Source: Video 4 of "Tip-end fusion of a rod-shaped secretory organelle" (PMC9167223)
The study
The authors use primary human umbilical vein endothelial cells (HUVEC) to study how Weibel–Palade bodies (WPB), rod-shaped secretory organelles that store von-Willebrand factor (VWF), fuse with the plasma membrane, and what the Rab27a-binding protein Slp2-a does in this.

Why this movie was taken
It tests the role of the two C-terminal C2 domains of Slp2-a, which can bind lipids; a companion movie shows the full-length protein. The cells express Slp2a-ΔC2AB-GFP (green), a version lacking both C2 domains, and VWF-RFP (red), which marks the WPB cargo; overlap appears yellow to orange. Single-panel live confocal time-lapse; 100 µM histamine, which triggers WPB secretion, is added during recording. Playback is 12 frames per second; the real frame interval, the exact moment of histamine addition and the scale are not given. The file was matched to Video 4 by file order; no label in the frames confirms this.

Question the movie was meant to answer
How are the truncated Slp2-a and VWF distributed before and after histamine, and does either distribution change?

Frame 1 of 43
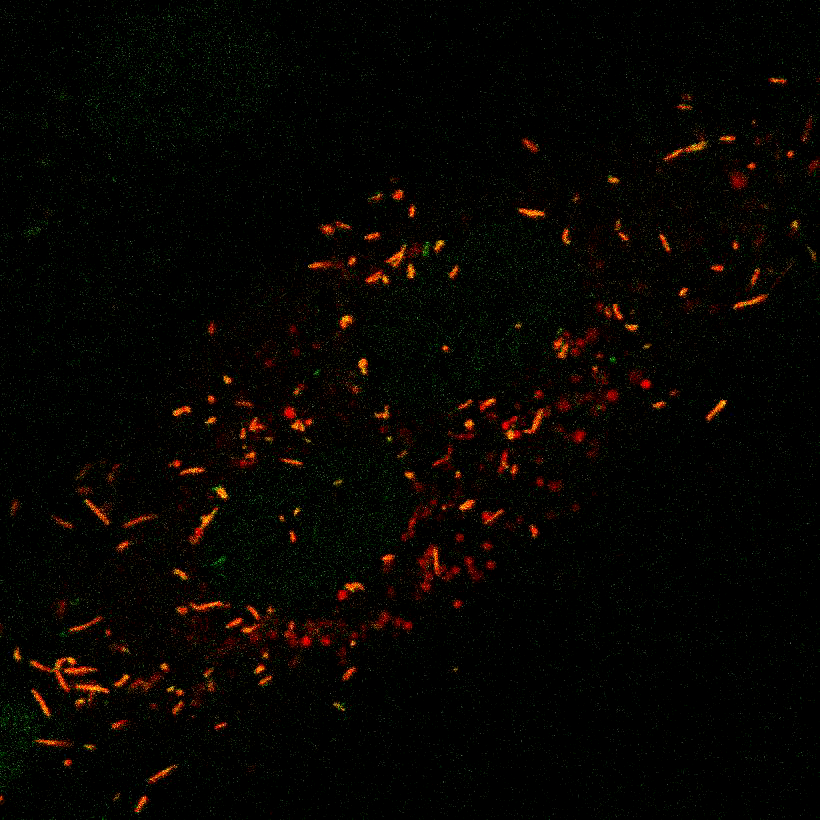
These endothelial cells store VWF in Weibel–Palade bodies, whose rod shape comes from VWF packed inside as parallel tubules. From other work, maturing WPBs acquire Rab27a, which recruits effectors such as Slp2-a through their N-terminal domain. Histamine raises cytosolic calcium through its receptor, WPBs fuse with the plasma membrane, and VWF unfurls outside. Slp2-a's C2 domains can bind lipids, so this truncation asks where the protein goes when only its Rab27a-binding end can direct it, and whether histamine changes that.

The cells look to be at rest, although the time of histamine addition is unknown. Many intact rods carry both VWF and Slp2a-ΔC2AB, the latter along their whole length, scattered from around the nuclei to the cell periphery, so the C2 domains are not needed for WPB recruitment. No continuous plasma-membrane outline is visible. Faint diffuse signal in the GFP channel fills two oval, probably nuclear, areas, but a neighbour's oval with no clear double-labelled rods around it is about as bright, so this may be autofluorescence as well as soluble protein. Rounder VWF-positive bodies, clustered near these areas, carry little Slp2a-ΔC2AB. They may be immature WPBs: in other HUVEC, the less elongated, perinuclear ones lack Rab27a (PMC8794916). Degradative compartments holding VWF-RFP are the alternative; the frame cannot distinguish these. A few Slp2a-ΔC2AB structures with little VWF-RFP could be WPBs containing mainly untagged VWF, or organelles that moved between channel exposures.

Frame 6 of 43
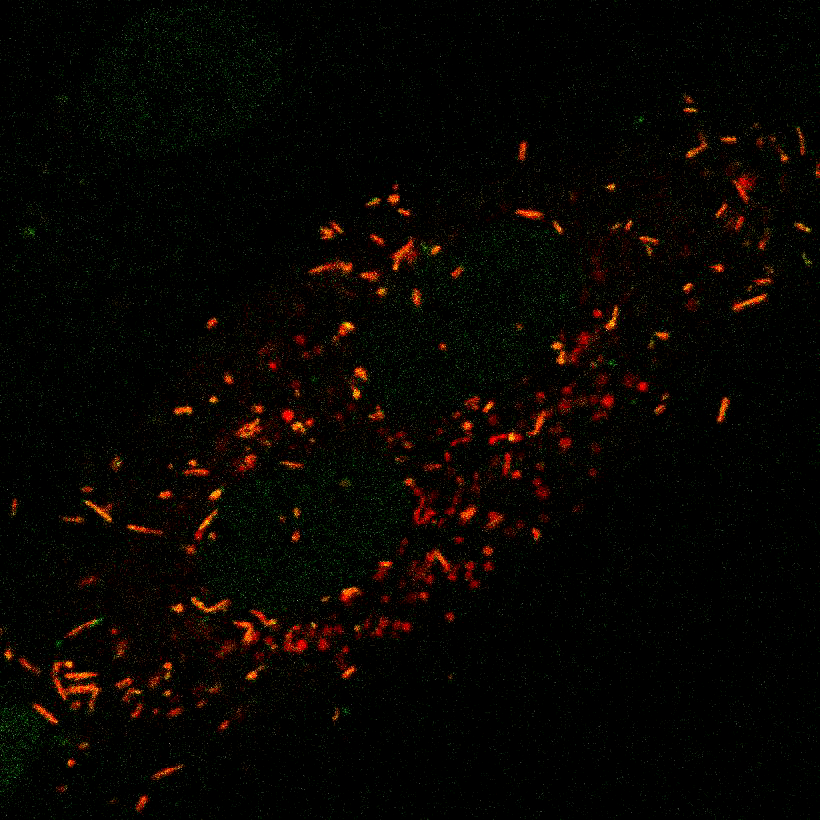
The endothelial cells are still holding most of their VWF in rod-shaped Weibel–Palade bodies, which move and turn while Slp2a-ΔC2AB stays on them. An isolated rod at the cell's flank and another beyond the upper nucleus swing to new angles, while many others shift only slightly. Such local movement probably reflects cytoskeletal motors, tethering and passive jostling. The label travels with the rods, so its attachment lasts without the C2 domains. By the lower nucleus, a nearly straight rod now looks V-shaped, either because it bent or because a second rod met its end.

A rod near each far end of the labelled region disappears late in the interval. Neither visibly rounds up or leaves a VWF patch, and other rods appear nearby, so movement through the confocal plane explains this as well as fusion does. A histamine response is not yet evident. The round, VWF-rich bodies remain poor in Slp2a-ΔC2AB, and no GFP outline forms at the plasma membrane.

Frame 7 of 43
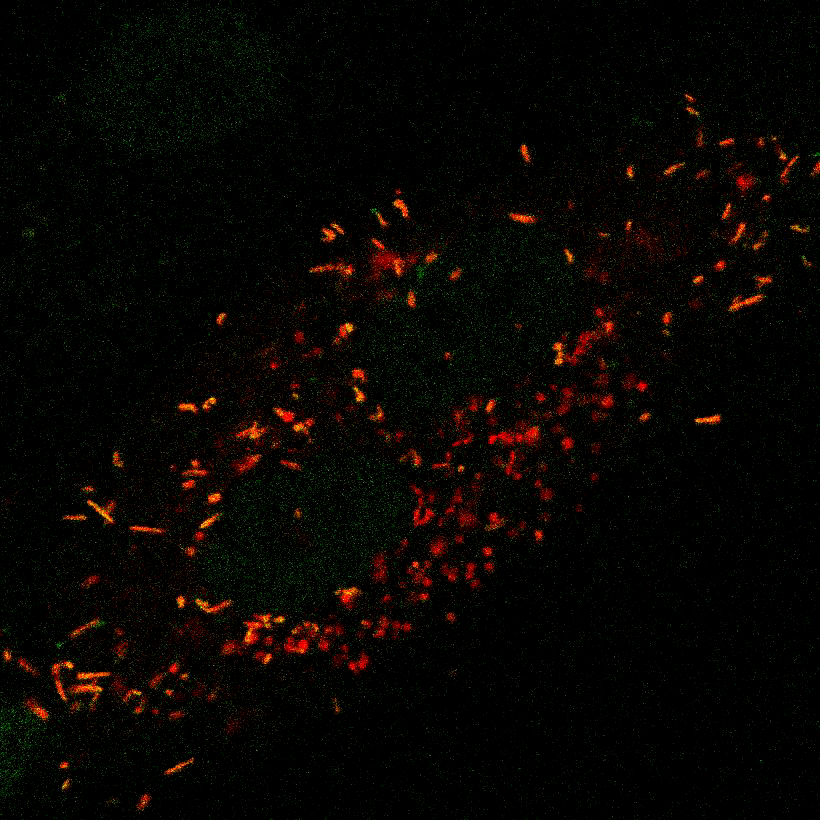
The endothelial cells now show the first plausible signs of VWF secretion, suggesting that the histamine response is beginning. Beside the upper nucleus, a rod carrying both labels gives way to a faint, spread VWF patch with no matching Slp2a-ΔC2AB; a brighter patch forms on the nucleus's opposite flank, where another rod lay. When a Weibel–Palade body fuses, its acidic lumen neutralises and the VWF tubules lose their order, so the rod rounds up and cargo spreads outside. Other double-labelled rods in the perinuclear crowd are replaced by rounder, VWF-rich bodies with little GFP, although organelle movement could explain some of these.

Loss of GFP at these sites fits Slp2a-ΔC2AB leaving as the granule membrane merges, probably dispersing into cytosol or membrane too thinly to detect; no surface outline appears. Most peripheral rods remain double-labelled, and the isolated flank rod simply turns, so release is selective. Persistence of the patches would strengthen the case for fusion.

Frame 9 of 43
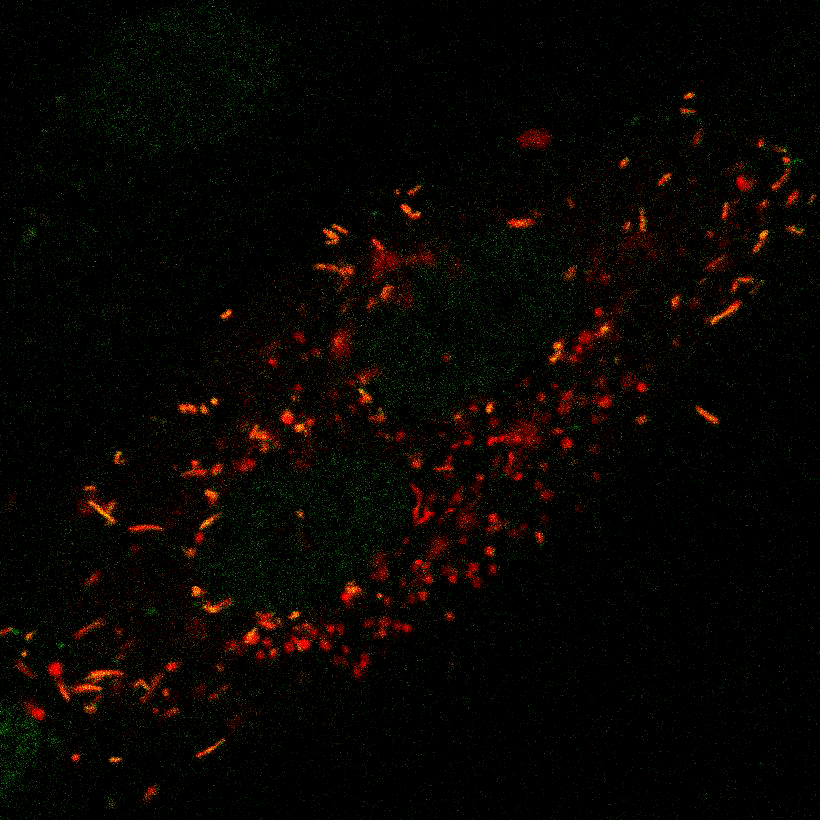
The endothelial cell is now clearly secreting VWF. The clearest case is the isolated rod beyond the upper nucleus: within two frames it is replaced by a wider, oval VWF patch with no detectable Slp2a-ΔC2AB. No neighbouring organelles confuse the reading here, so this is most likely a Weibel–Palade body that fused, its VWF swelling as the lumen neutralises and the tubules unpack. Near the cell's lower end, two double-labelled rods give way to rounder, GFP-poor bodies, probably the same collapse at an earlier stage. Another diffuse patch spreads among the round perinuclear bodies.

The patches beside the upper nucleus persist, which favours released VWF that stays near its exit site over organelles passing through focus. Slp2a-ΔC2AB forms no plasma-membrane outline or lasting spot at these sites, so it probably detaches or dilutes upon fusion. Many rods, including the still-turning flank rod, keep both labels, so the cell has spent only part of its store.

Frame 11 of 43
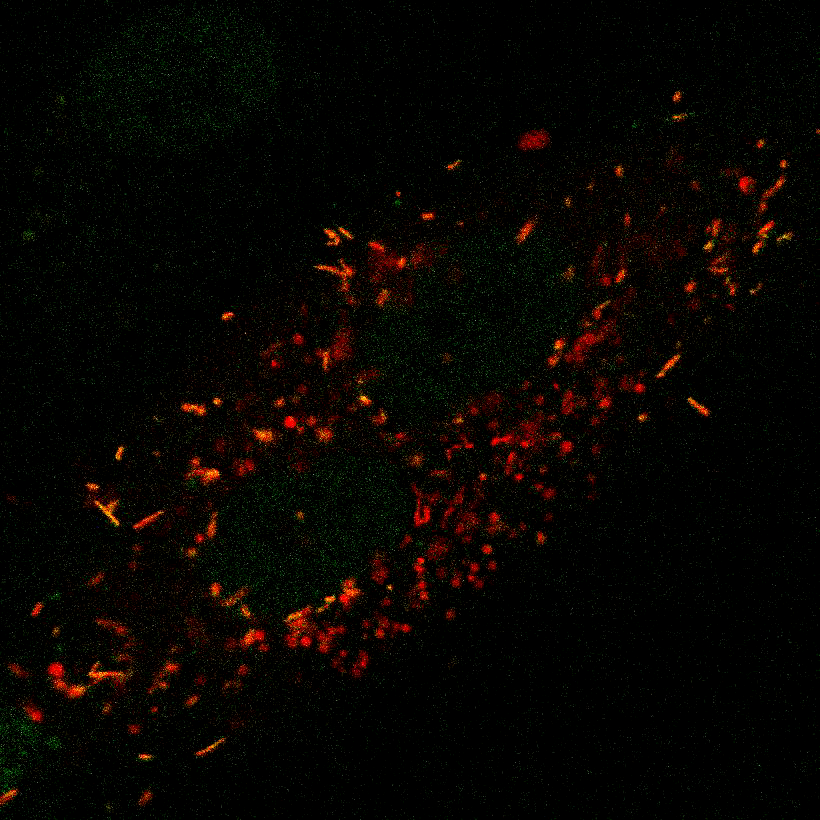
The endothelial cell keeps its released VWF in place while its unspent Weibel–Palade bodies go on moving. The isolated oval patch beyond the upper nucleus and the round VWF bodies near both cell ends hold their positions, still without Slp2a-ΔC2AB, as nearby rods turn and shift. That contrast supports fusion: secreted VWF probably stays attached to the cell surface or to its exit site, whereas intact organelles remain free to move.

New release is modest but not absent. Near the lower end, a rod touching the first round body thickens into a swollen, VWF-rich body that still carries some Slp2a-ΔC2AB, so this organelle is probably collapsing now. Beside the upper nucleus, on the side facing the round-body cluster, separate VWF bodies give way to a larger, elongated VWF-rich patch. This could be further exocytosis or several organelles gathering, and one interval cannot separate them.

A double-labelled rod appears beside the flank rod as a rod of similar length leaves the edge of the upper-tip crowd, so it was probably transported inward. Slp2a-ΔC2AB stays on such rods and still forms no plasma-membrane outline, so stimulation has not stripped it from unfused organelles.

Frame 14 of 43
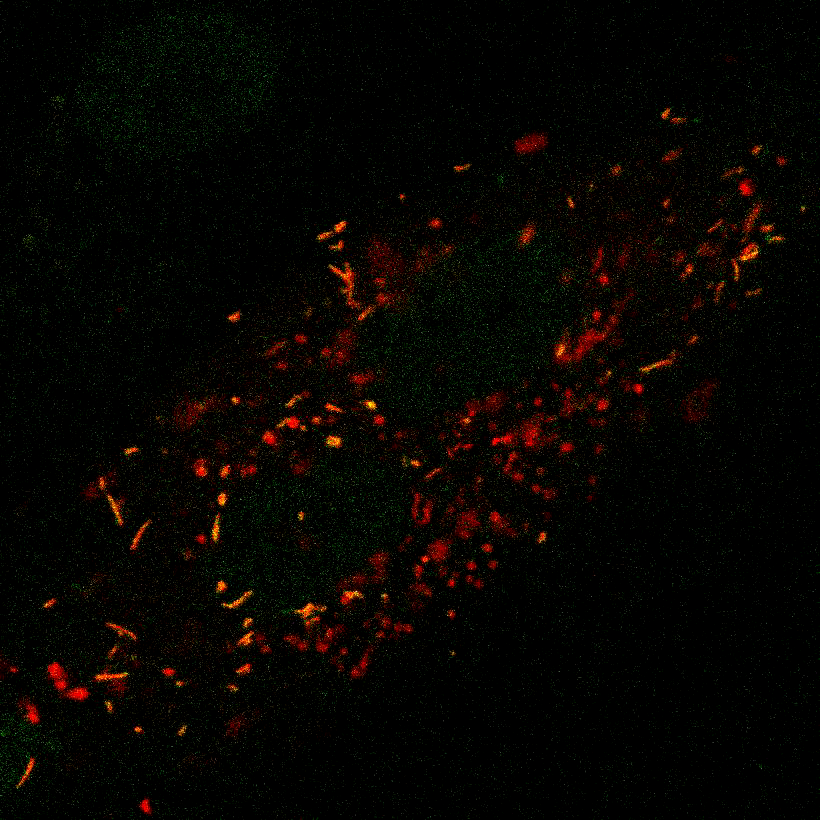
The endothelial cell keeps secreting, with several fusions at its margins. Of the two isolated rods on the cell's flank, the outer one gives way within two frames to a broad, faint VWF patch that becomes ring-like. Another long double-labelled rod, near the lower end, is lost at the same time as a diffuse patch appears close by. At the far lower edge a rod becomes a round VWF body, and the body that was swelling beside the first round one is now compact and has lost its Slp2a-ΔC2AB. One frame later, a peripheral rod between the two nuclear levels is replaced in place by a wide VWF patch. Rod and GFP vanish together as the cargo spreads, which fits fusion better than drift out of focus. The ring may be VWF expanding within or around the opened granule, but this is a guess.

These patches leave no lasting Slp2a-ΔC2AB, and no membrane outline forms. The inner flank rod only turns, keeping both labels, so release remains one organelle at a time. Rods around the lower nucleus look crisper and more numerous, probably from a small focal shift rather than new WPBs.

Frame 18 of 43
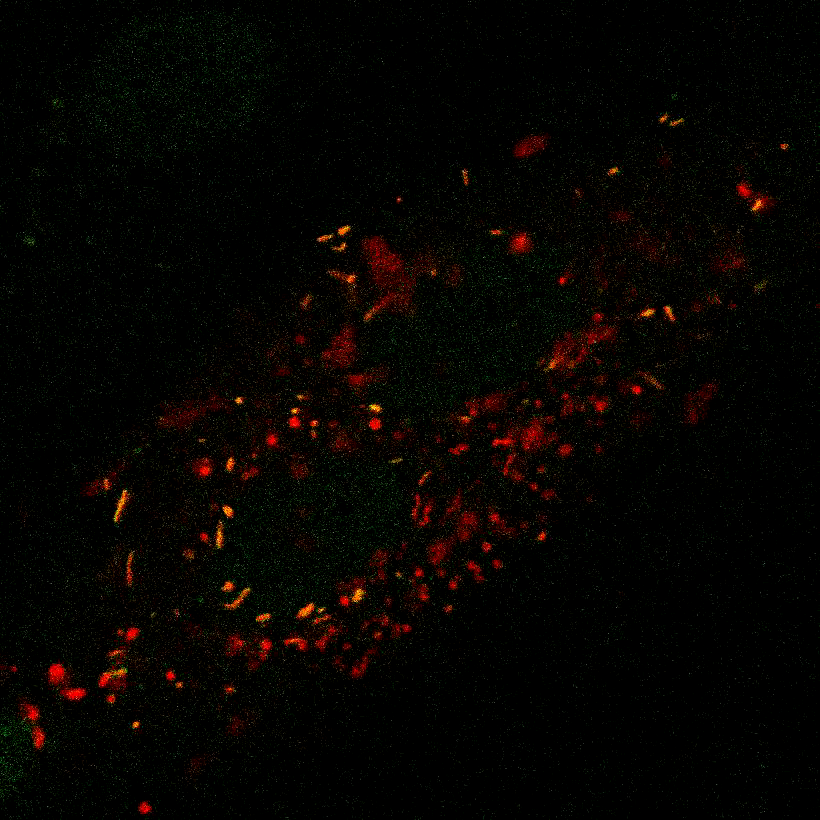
The endothelial cell has speeded up its secretion and spends Weibel–Palade bodies at both ends. The clearest conversion is beside the upper nucleus, where a rod gives way within two frames to a bright, round VWF body without Slp2a-ΔC2AB that then stays put. Near the lower end one double-labelled rod is replaced by a round body early, and a second rounds up later with some GFP still beside it. At the far lower tip, a long rod is lost as a VWF body appears near its upper end. This rod-to-sphere change fits VWF tubules unpacking as the lumen neutralises.

At the opposite tip, the crowd of rods thins sharply early on, leaving faint VWF haze. Fusion probably explains part of this, but some rods may have moved or left the focal plane. The VWF patch beside the upper nucleus brightens, suggesting further release there.

Surviving rods, including the inner flank rod, still carry Slp2a-ΔC2AB, and no plasma-membrane outline forms, so its GFP is lost organelle by organelle.

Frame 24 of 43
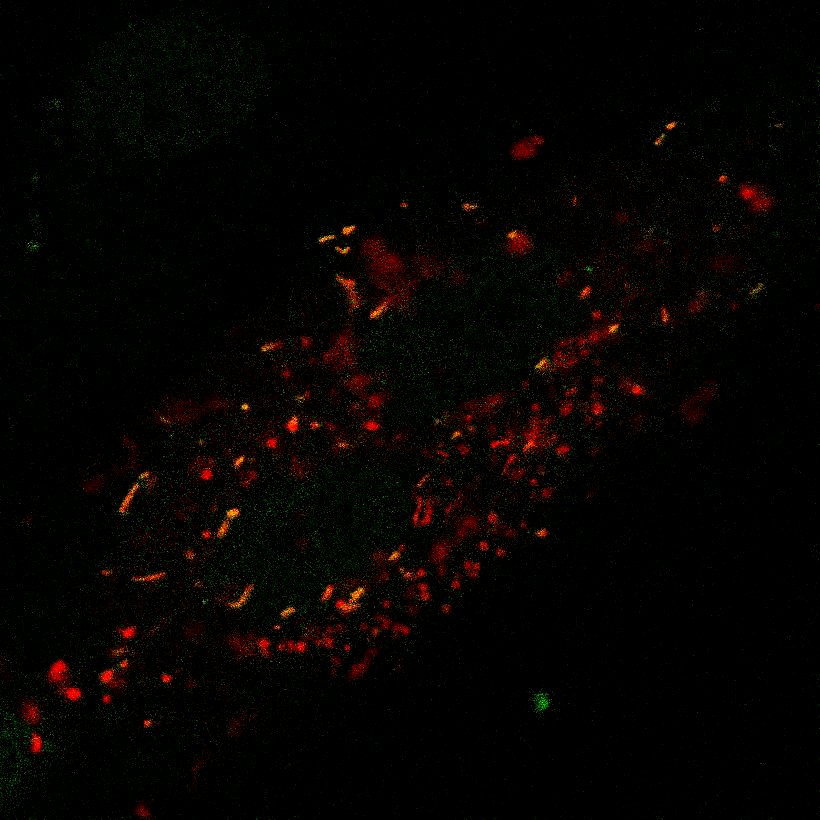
The endothelial cell's secretion has slowed, and most of its remaining Weibel–Palade bodies move without fusing. The clearest new release lies between the two nuclei: a short double-labelled body loses Slp2a-ΔC2AB early on, leaving a round VWF body that softens slightly. At the upper tip, a double-labelled rod also vanishes early beside an existing VWF body and patch, but it may have moved away rather than fused.

On the flank opposite the ring-like patch, the lower of two isolated rods swings through roughly a right angle with both labels intact, and two rods beside the lower nucleus come to lie end to end. The rod near the ring-like patch drifts in among the round VWF bodies and becomes faint. Such mobility suggests that these organelles are not yet committed to fusion. The slowdown may reflect falling calcium or fewer fusion-ready WPBs; the movie measures neither.

Most older VWF patches stay put, consistent with released cargo held near its exit sites. Slp2a-ΔC2AB still forms no plasma-membrane outline; a VWF-free GFP spot that appears late lies outside the labelled area and is no evidence of redistribution.

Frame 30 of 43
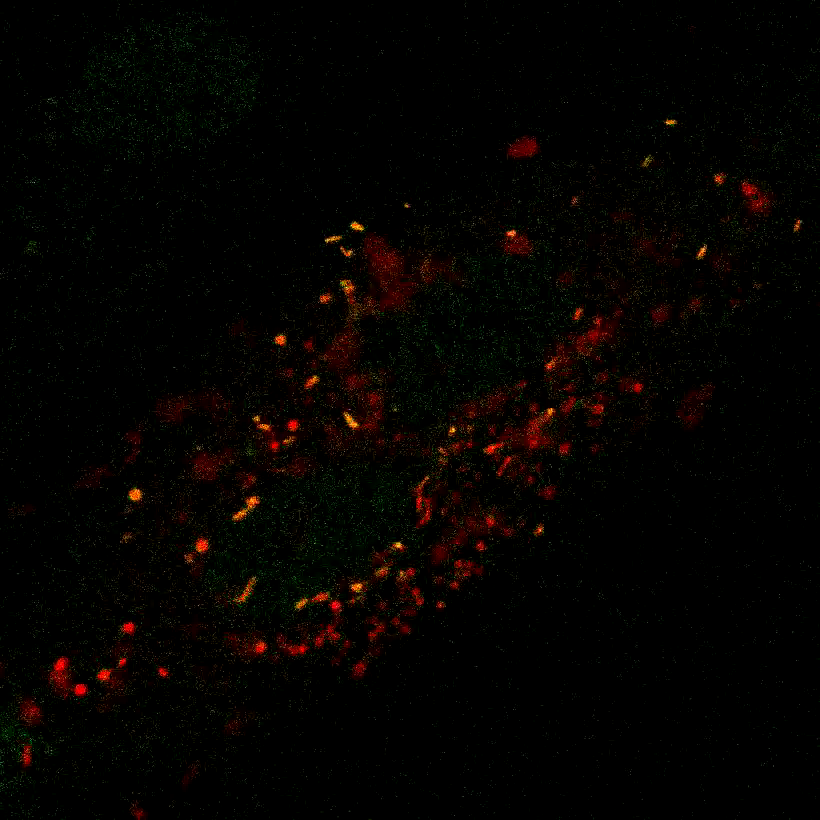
The endothelial cell is still spending Weibel–Palade bodies, now including an isolated rod on the flank opposite the ring-like patch, which had kept its shape and both labels until early in this interval. It becomes a compact sphere that still carries Slp2a-ΔC2AB two frames later, and a rod between the nuclear levels does the same. The rod below it, which had swung through a right angle, moves toward the lower nucleus, then is replaced by a round body richer in VWF than GFP.

These rods may have fused without giving up their Rab27a machinery. In other work, WPBs that fuse transiently collapse from rod to sphere and swell; VWF inside them stays immobile, and Rab27A can still be followed on them (PMC4169479). A rod tipped on end could also look round, but two similar, lasting spheres favour collapse. GFP loss therefore need not coincide with rounding.

Near the lower nucleus, a compact VWF body opens early into a faint, lasting patch, suggesting delayed cargo spread. Other surviving rods keep both labels, and Slp2a-ΔC2AB still forms no plasma-membrane outline.

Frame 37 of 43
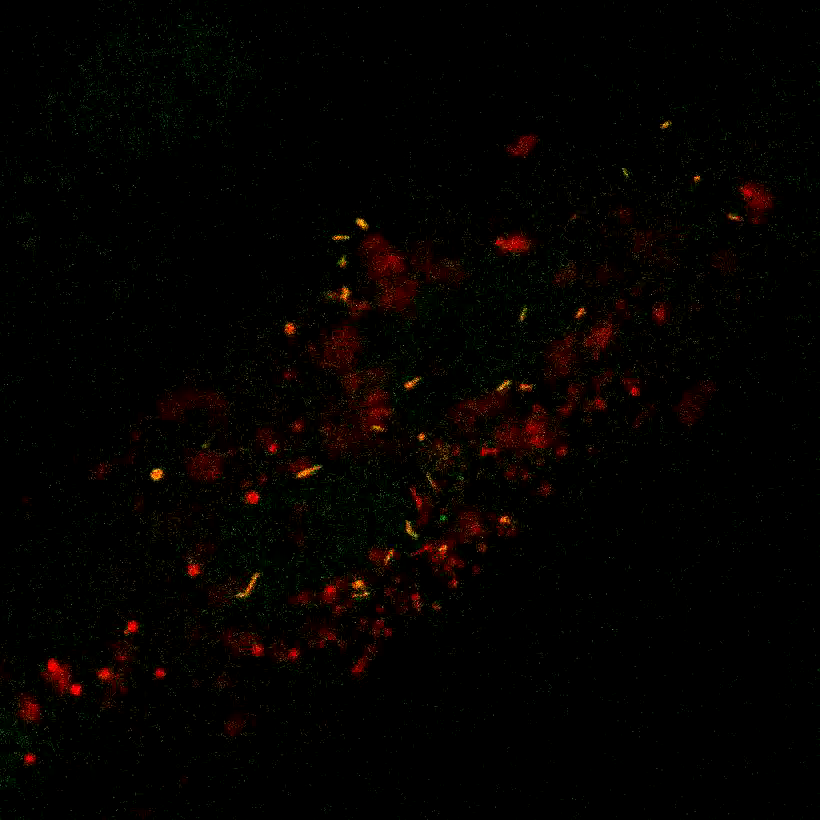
The endothelial cell is still releasing VWF one organelle at a time. Where two rods lay end to end beside the lower nucleus, one becomes a round VWF body without Slp2a-ΔC2AB that then stays put. Its neighbour pulls away as an intact double-labelled rod, so two organelles in the same place can meet different fates; calcium is not reported here. Late in the interval, a double-labelled body beside the old VWF patch below the isolated one loses its GFP as that patch brightens and widens, suggesting another release there. At the far lower tip, an elongated VWF body rounds up early.

The sphere formed from the flank rod keeps Slp2a-ΔC2AB and, in the second half of the interval, travels about one and a half of its own diameters toward the lower nucleus. A granule that had fully merged with the plasma membrane should not move like this, so it may be one that opened briefly and resealed, or one that rounded without fusing. The second such sphere stays in place.

A compact GFP spot without VWF persists beside the lower nucleus; its origin is unclear. Slp2a-ΔC2AB still forms no plasma-membrane outline.

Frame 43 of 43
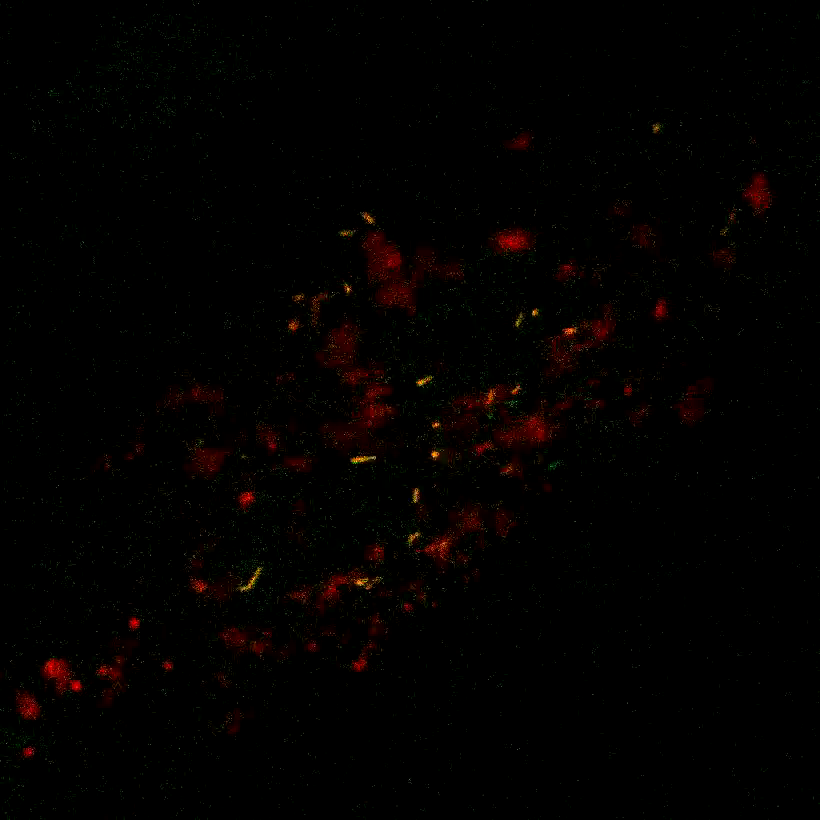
The endothelial cell ends the movie with much of its visible VWF in patches and round bodies, and a smaller reserve of intact Weibel–Palade bodies. In the VWF-rich cluster beyond the lower nucleus, a double-labelled body fades from both channels over a VWF patch that remains, suggesting one more release; bodies close by at the nuclear edge keep their Slp2a-ΔC2AB. The travelling sphere reaches an old VWF patch, dims in both channels and disappears; it may have finally fused or left focus, so its earlier state stays unresolved. Several compact VWF bodies near the lower nucleus become dim or diffuse, through cargo spreading, bleaching, focal drift or the poorer image quality of the last two frames.

Surviving WPBs stay mobile: a rod above the lower nucleus travels steadily inward, probably along microtubules, leaving a nearby VWF patch behind. Some upper-tip rods vanish without a patch, so movement out of focus is as likely as fusion.

Overall, VWF changes shape and spreads, whereas Slp2a-ΔC2AB stays along the whole length of unfused WPBs and never visibly redistributes to the plasma membrane. Release therefore proceeds in this cell, but with endogenous Slp2-a possibly present, this cannot show that the C2 domains are dispensable.

